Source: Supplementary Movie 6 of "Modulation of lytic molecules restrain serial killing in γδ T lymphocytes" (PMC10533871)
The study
The authors expand Vγ9Vδ2 T cells from human blood with zoledronate and IL2, isolate them, and use live imaging in microwell chips to study how single cells interact with tumour cells. HMBPP is a phosphoantigen that activates these cells through their T cell receptor.

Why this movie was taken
It shows γδ T cells without any tumour target cells, in hexagonal wells 80 µm wide and 300 µm deep. Top, panel a: untreated. Bottom, panel b: with HMBPP (1.5 µM in the general method; not restated for this movie). The panels play one after the other, b starting at about 18 s of the video. Brightfield only; no fluorescent marker is described. Arrows in the opening frame point to γδ T cells. The general method is one image every 3 min for 16 h with a 10x objective; the printed clock runs from 00:00:00 to 16:00:00. Playback is slowed in places. There is no scale bar, and the day of expansion (4 or 14) is not stated.

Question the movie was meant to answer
How do γδ T cells confined without target cells behave over 16 h, untreated or with HMBPP?

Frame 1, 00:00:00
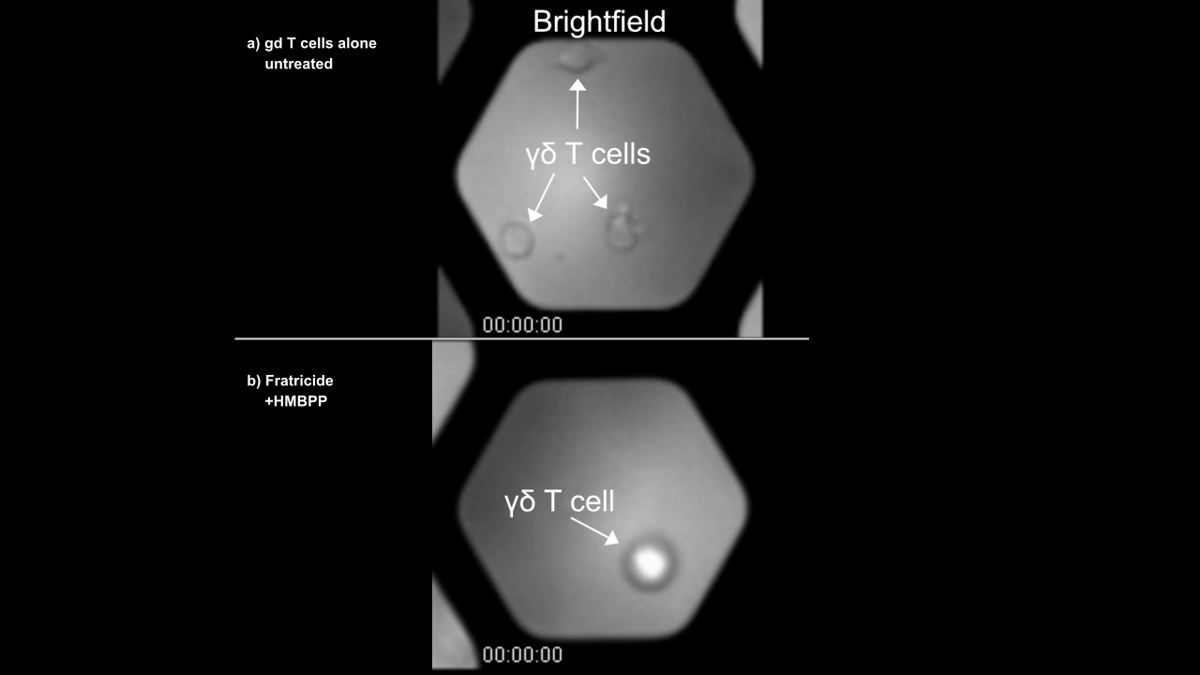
These are human Vγ9Vδ2 T cells, expanded from blood with zoledronate and IL2, confined in small groups or alone in deep microwells without tumour targets. They normally crawl by actin-driven protrusion and survey the surfaces they touch. From other work, HMBPP binds the intracellular domain of BTN3A1 and, with BTN2A1, changes what the Vγ9Vδ2 receptor recognises on the presenting cell; engagement leads to calcium signalling, cytokine release and delivery of perforin and granzymes. Because γδ T cells carry butyrophilins themselves, HMBPP could make each cell a target for its sisters. The experiment probes that possibility, which the authors' label "Fratricide" anticipates, against untreated cells.

At time zero, the untreated well holds three separate cells, each roughly 10 µm across if the well is 80 µm wide. One is smooth and round, one rests against the wall, and one is irregular with small projections, probably protrusions or blebs, which suggests an active cortex but does not yet show migration. In the HMBPP well, one γδ T cell is marked; its bright centre and broad dark ring probably reflect a rounded cell out of focus, so neither activation nor death can be read from it. No partner is evident, and brightfield alone cannot report killing directly.

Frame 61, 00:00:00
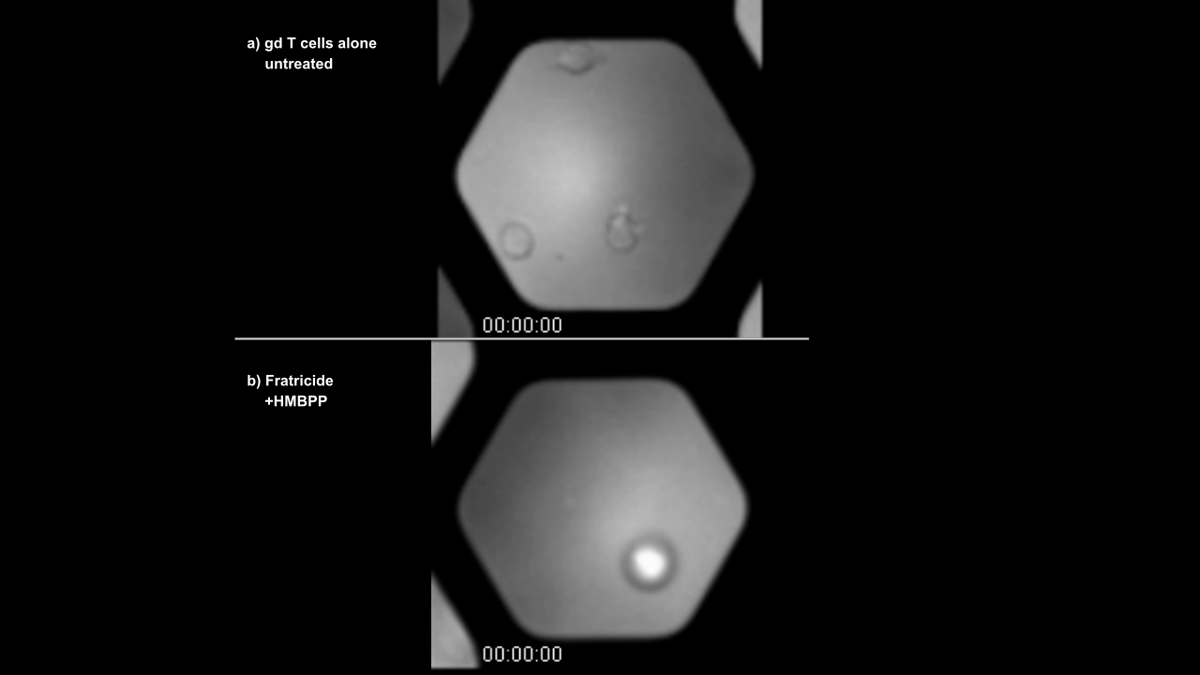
The γδ T cells have not changed, because the clock still reads zero and only the labels have gone. Neither movement nor a response to HMBPP can be judged yet.

With the labels removed, the count of possible partners is firmer. No further cell was hidden in the untreated well, so its three cells start apart, without visible contact. The HMBPP well still shows one evident γδ T cell. If it really is alone, it has no sister cell to present the phosphoantigen-bound butyrophilin complex to its receptor, and fratricide in the strict sense would need a second cell. In a well 300 µm deep, however, another cell could lie beneath it or far out of focus, so this single outline does not prove isolation.

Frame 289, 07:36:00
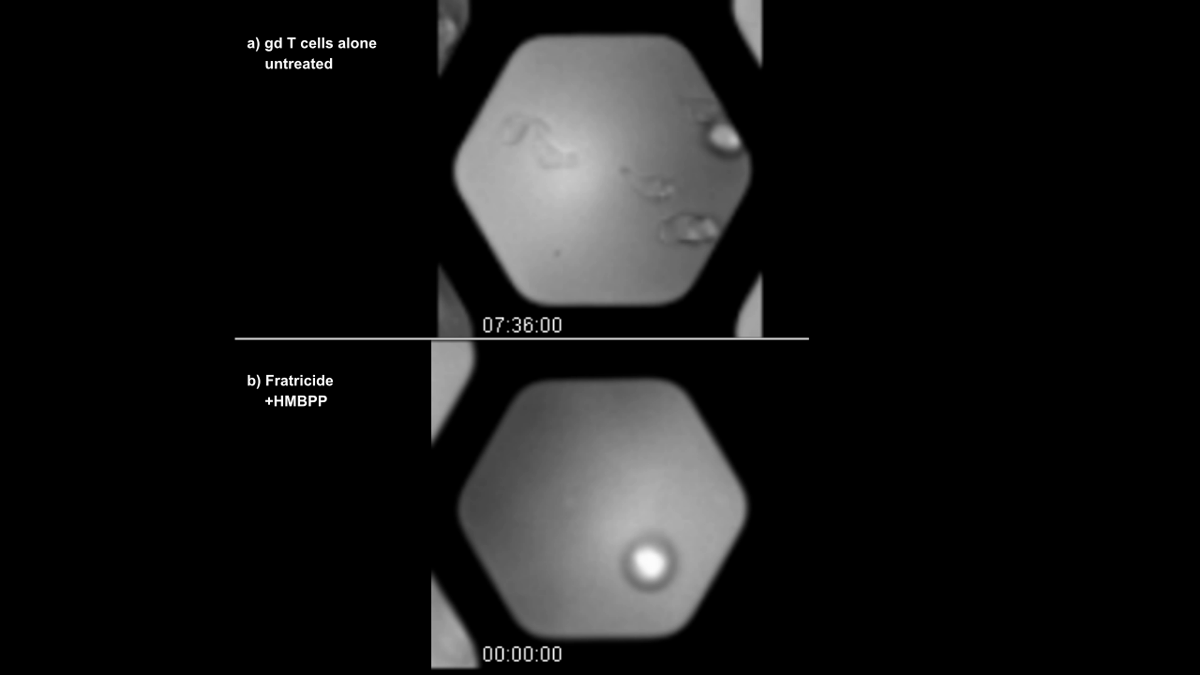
The untreated γδ T cells are crawling and dividing, so they need neither tumour cells nor added phosphoantigen to move or to complete the cell cycle. Over 7.6 h they repeatedly switch between round and stretched shapes, and several now have thin trailing processes, probably uropods drawn in by actomyosin behind an actin-rich front.

Two splits are visible. One cell rounds up at 4:42, stays round, and at 5:21 two smaller bodies lie in its place. Another stays smooth and round from 6:18 to 6:42, roughly 10–11 µm across, and at 6:48 is replaced by a touching pair roughly 8 µm wide. Mitotic rounding followed by cytokinesis fits both, as expected of cells still cycling after expansion in IL2.

Division does not explain every change in number. Only one cell is visible at 1:12, three at 3:06 and four at 3:21, so cells probably also climb the walls out of view and return; the bright cell at the wall looks out of focus, as a climber would. Neighbours touch without collapsing. The HMBPP sequence has not started.

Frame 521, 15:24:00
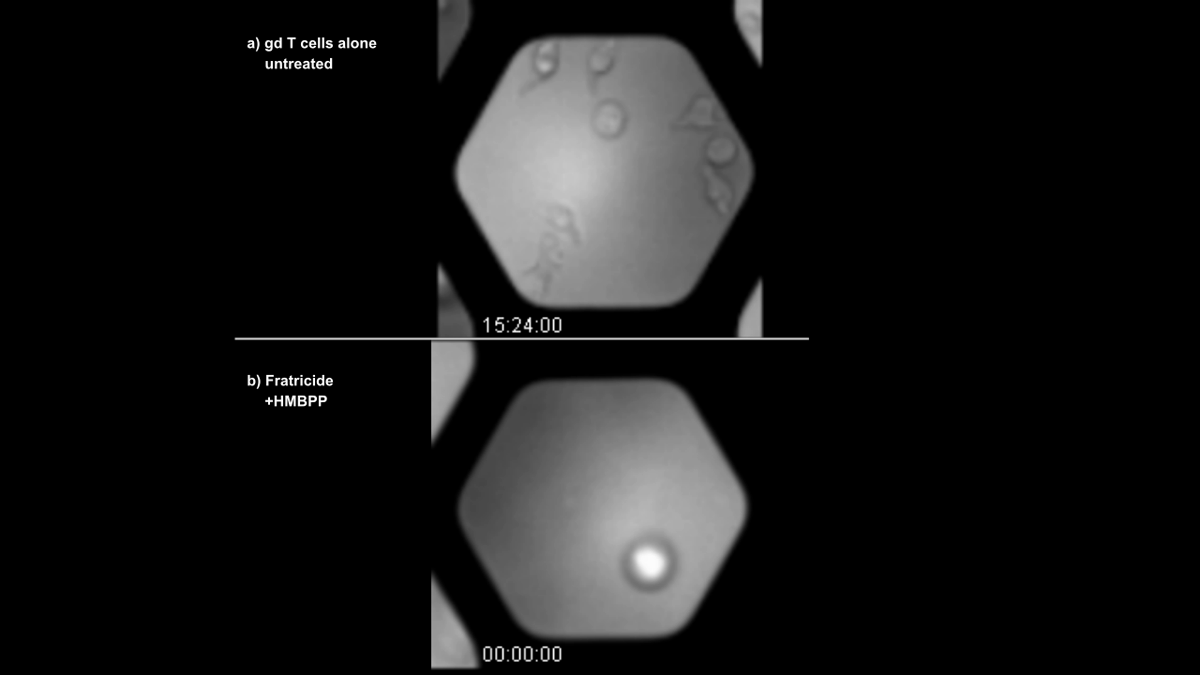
The untreated γδ T cells keep crawling and dividing through 15.4 h, so confinement and contact with sister cells do not visibly trigger killing. Many have the broad body and thin tail of a polarised T cell.

Two more divisions explain much of their rise to about eight. One cell stays round from 7:54 to 8:27, roughly 12 µm across, and by 8:42 two bodies roughly 9 µm wide sit together in its place. Another rounds by 12:18, shows a faint bar across its middle at 12:33, possibly the metaphase plate, and is two equal bodies at 12:42. Their sizes suit one cell volume shared between two daughters. One of two smooth, round cells now present has been round since 15:15 and could be the next to divide.

Contacts do not stop the cells for long. Stretched cells are joined end to end at 9:06 and 9:15, and several gather mid-well at 14:03, yet by 15:24 they are spread along the walls and floor. No collapsed remnant is left behind.

The HMBPP well is still at time zero.

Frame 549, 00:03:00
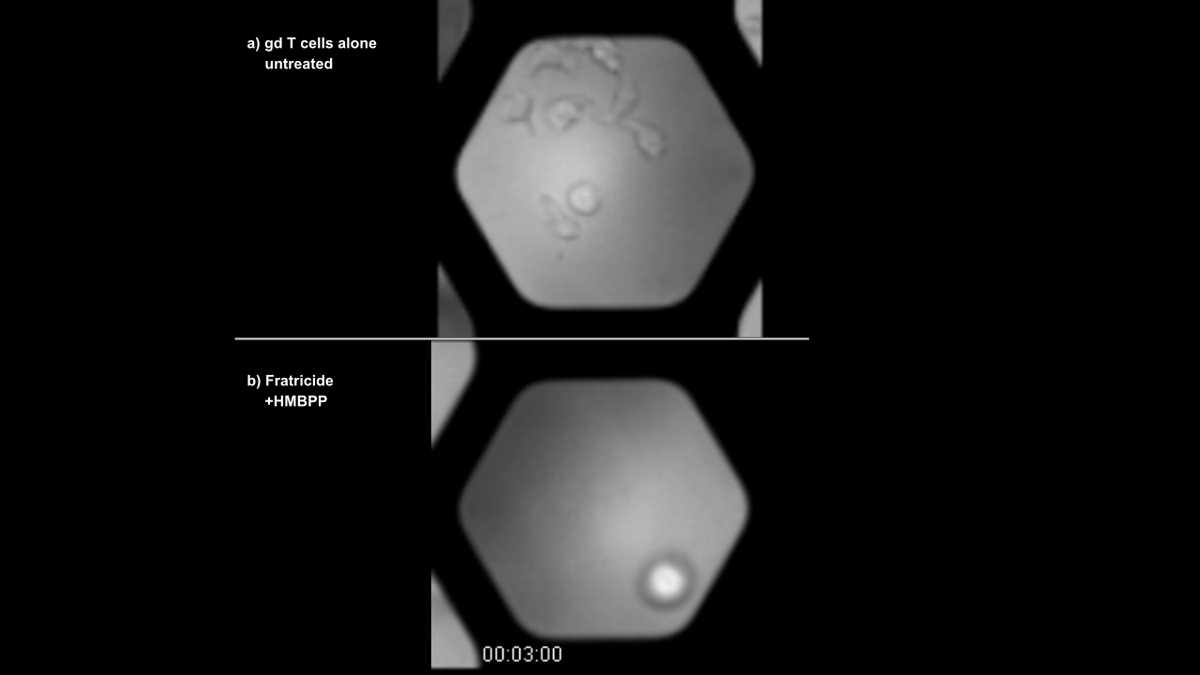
The untreated γδ T cells finish the 16 h still crawling, with about eight intact cells and no collapsed ones. In the last 36 min they shift from scattered to mostly one side of the well, where several overlap and stretch. Two cells stay joined by their tails from 15:30 to 15:48, drawing out a long, thin strand between them, so prolonged tail contact needs no HMBPP. One of the two round cells is no longer distinct by 15:39, when a tailed cell lies beside the other, so it probably resumed crawling. The other is still round at 16:00, about 45 min after it was first seen round. The earlier dividers stayed round for at least 25–40 min, so it is probably in mitosis, although it has not split.

The HMBPP sequence has now begun, and its single evident γδ T cell moved about 7 µm toward the wall in 3 min. That speed suits a crawling T cell, but it stays round without a visible front or tail, so settling or drift in the fluid is at least as likely. Its dimmer centre suggests a change in depth. No partner has appeared, and nothing yet indicates activation or killing.

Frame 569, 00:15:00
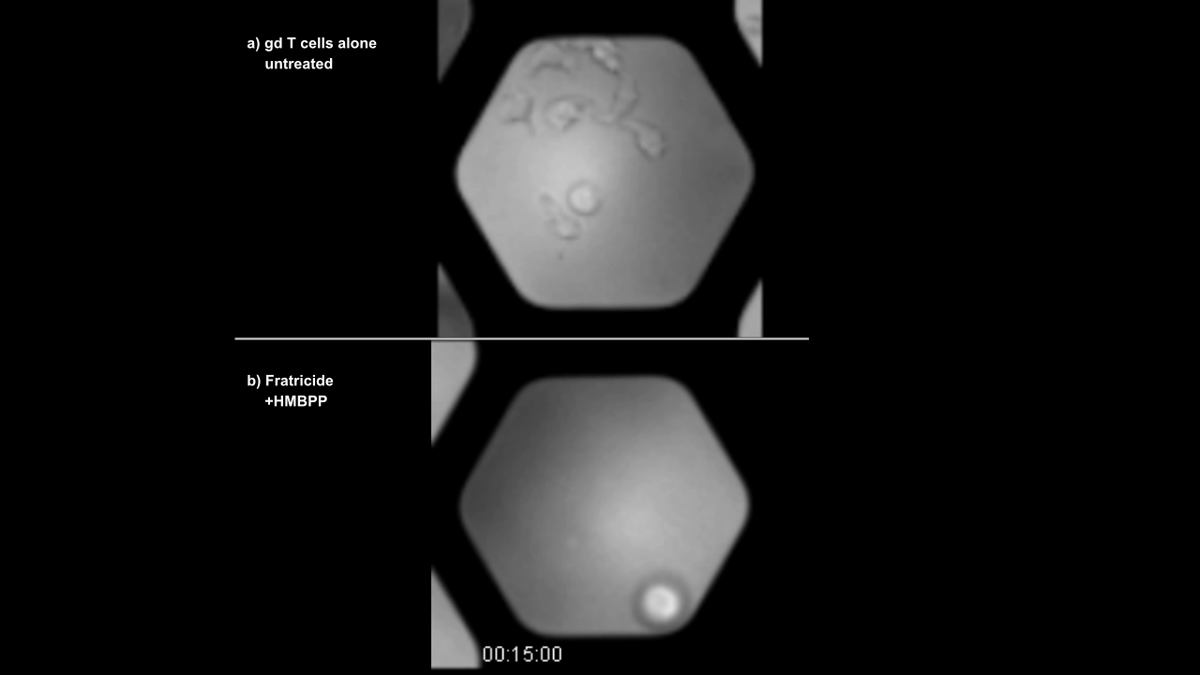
The HMBPP-treated γδ T cell is alive and remodelling its cortex, which makes passive drift a less complete explanation for its movement than I suggested. By 6 min it pushes out a blunt bulge toward the wall, by 9 min it is elongated along a different axis with a small point, and by 12 min it is round again. Such brief, shifting extensions suggest actin-driven protrusions or blebs that fail to stabilise into a lasting front, probably because the cell has little firm adhesion.

It travels only about 6–7 µm in 12 min, more than half of it in the last 3 min as it rounds up and moves into a corner of the well. That late shift could still be settling or drift. The cell stays out of focus, with no tail and no evident partner. Its shape changes also occur in untreated cells, so they cannot be credited to HMBPP, and it shows no shrinkage or fragmentation that would suggest death.

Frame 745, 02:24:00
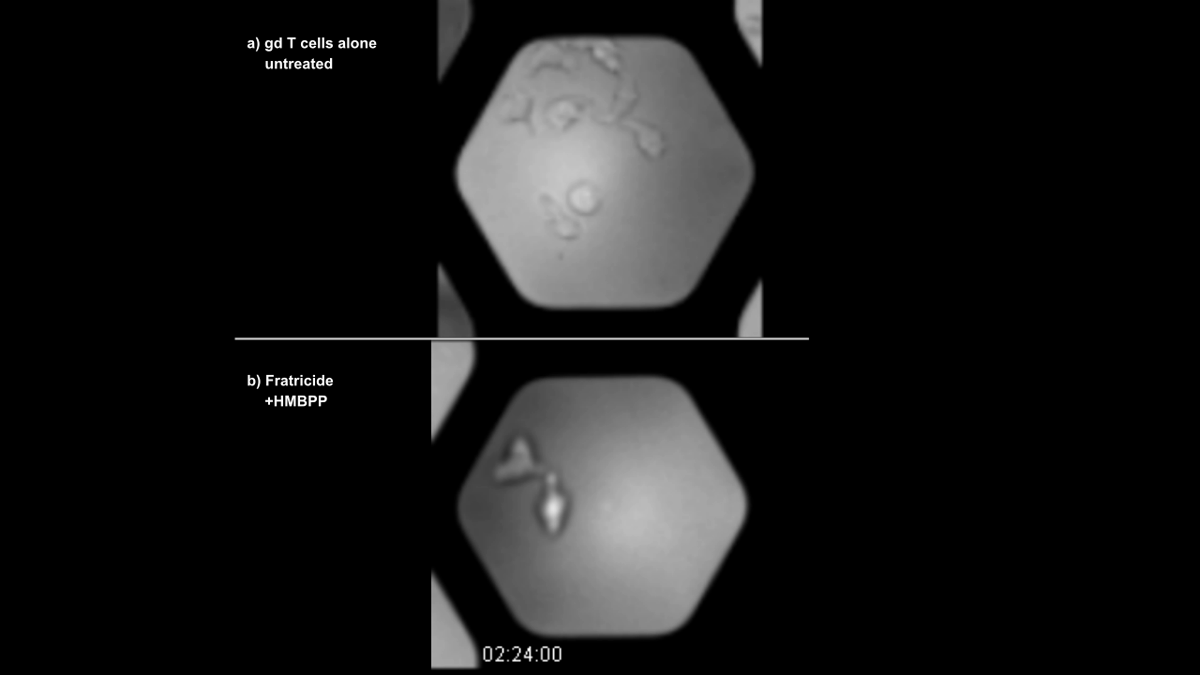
The HMBPP-treated γδ T cell has very probably divided, giving itself a sister. It stays round until 0:36, lengthens at 0:39 as in anaphase, and at 0:42 is pinched into two similar, smaller bodies, as expected from actomyosin ring constriction. A second cell arriving from above is very unlikely. The rounding I put down to weak adhesion was therefore probably mitotic.

By 0:57 the daughters have polarised into crawling shapes, and they cross the well together, moving about 45–50 µm in 24 min. Their link is not seen to be continuous. At 1:03 their tails lie roughly 5 µm apart with no visible strand, and at 1:06 one cell is almost out of focus at the wall. From 1:09 to 2:24 they are tail to tail again, with a thin strand between tapered ends. This could be a midbody bridge too fine to see when stretched, or adhesive uropods that parted and met again.

HMBPP need not have triggered the division: untreated cells divide too, and entering the cycle from rest usually takes many hours. Fratricide now has a possible partner, yet both daughters remain motile and intact.

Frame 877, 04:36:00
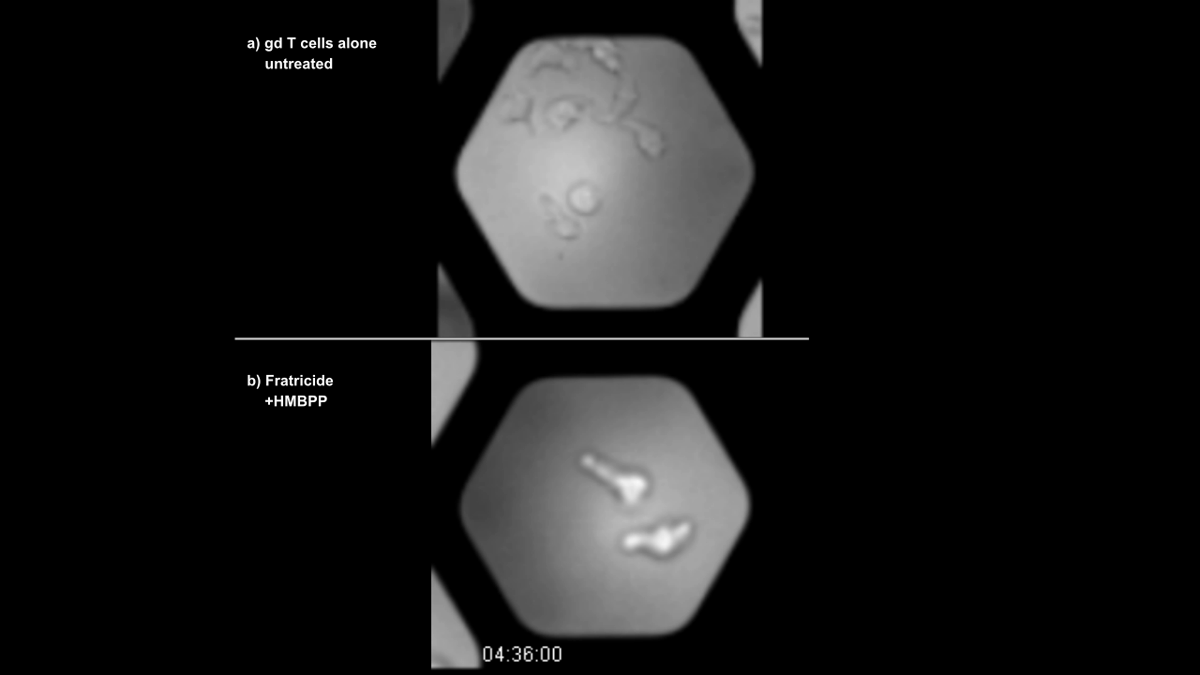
The two HMBPP-treated daughters finally come apart between 4:24 and 4:33, nearly 4 h after the cleft appeared. Until then they stay mostly tail to tail while their broad fronts point apart and keep changing shape. The link survives repeated reorientation and a shared trip from one wall to the opposite upper corner. At 3:06 it is drawn out into a beaded strand, and one bead could be the midbody. A delayed abscission, with opposing fronts pulling on the bridge while ESCRT-III finishes the cut, would fit. So would sticky uropods, because a gap was already visible at 1:03 and some untreated cells also travel joined by their tails. Neither force nor ESCRT is visible.

At 4:15 the tail tips barely meet, at 4:24 the link is stretched again near the wall, and at 4:33 the cells lie well apart, each with a free tail. Both stay polarised and intact, so hours of this contact with HMBPP have not produced visible fratricide, although a tail contact is not a killing synapse.

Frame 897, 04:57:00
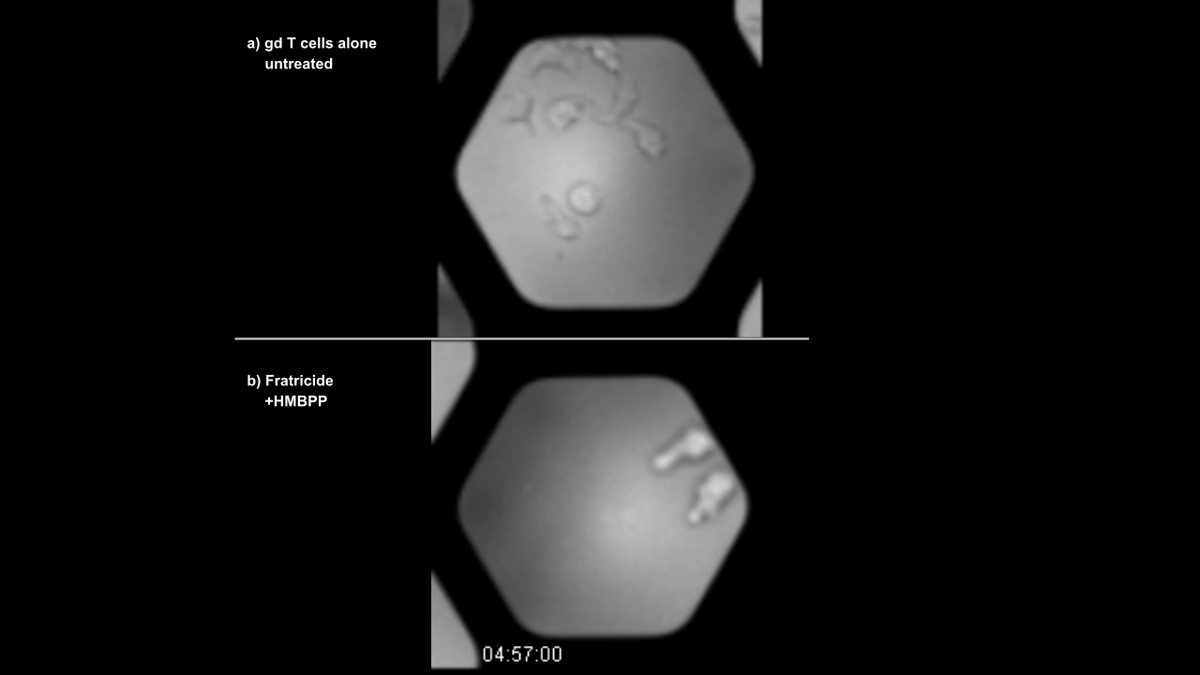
The separated daughters now crawl as independent T cells, which strengthens the case that abscission is complete. Each keeps its own front and knobbed tail with no strand between them, and instead of pulling apart tail to tail they head the same way, ending side by side with fronts at the wall and tails pointing into the well. Each covers about 20 µm net in 21 min. The leading cell is fastest between 4:39 and 4:45, at about 2.5 µm/min, then slows and turns along the wall.

Its front forks on reaching the wall at 4:45, and its sister's forks at 4:51. Rival actin protrusions probably compete at each front until one prevails, while myosin pulls in the tail. The shared heading could reflect a common cue or chance.

The sisters pass close at 4:45 and 4:51, perhaps touching, but neither stops to form a broad, lasting contact. Both stay intact, so there is still no visible fratricide.

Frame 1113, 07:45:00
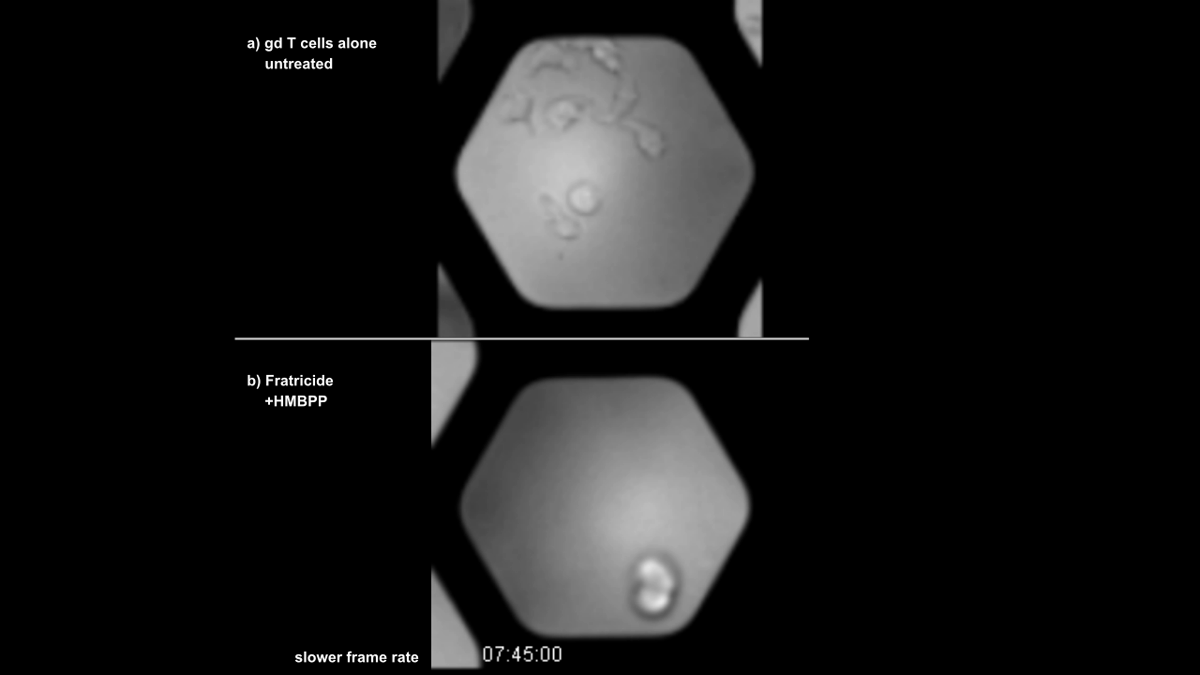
The HMBPP-treated sisters have switched from crawling to holding each other in a broad, lasting contact, the first arrangement here that could support a killing synapse. They do not go there directly. Their tails meet again at 5:09 and stay joined or entwined through most of the next hour, but from 6:18 to 6:24 the cells stand clearly apart, with tails free and no strand between them. They come back together by 6:30. By 6:48 one is rounding against its stretched sister, and from 6:54 both are compact and tailless, pressed together while the pair turns as a unit through 7:45.

The separation at 6:18, with tail ends more than 25 µm apart, makes a surviving midbody bridge unlikely, so the sisters probably re-adhered, more than once and first through their uropods.

In T cells generally, receptor engagement gives a stop signal: calcium rises, the uropod retracts and LFA-1 tightens the contact. HMBPP-dependent recognition could do this, but so could adhesion alone, and brightfield cannot show which cell, if either, is attacking. Neither has visibly burst or shrunk into a remnant.

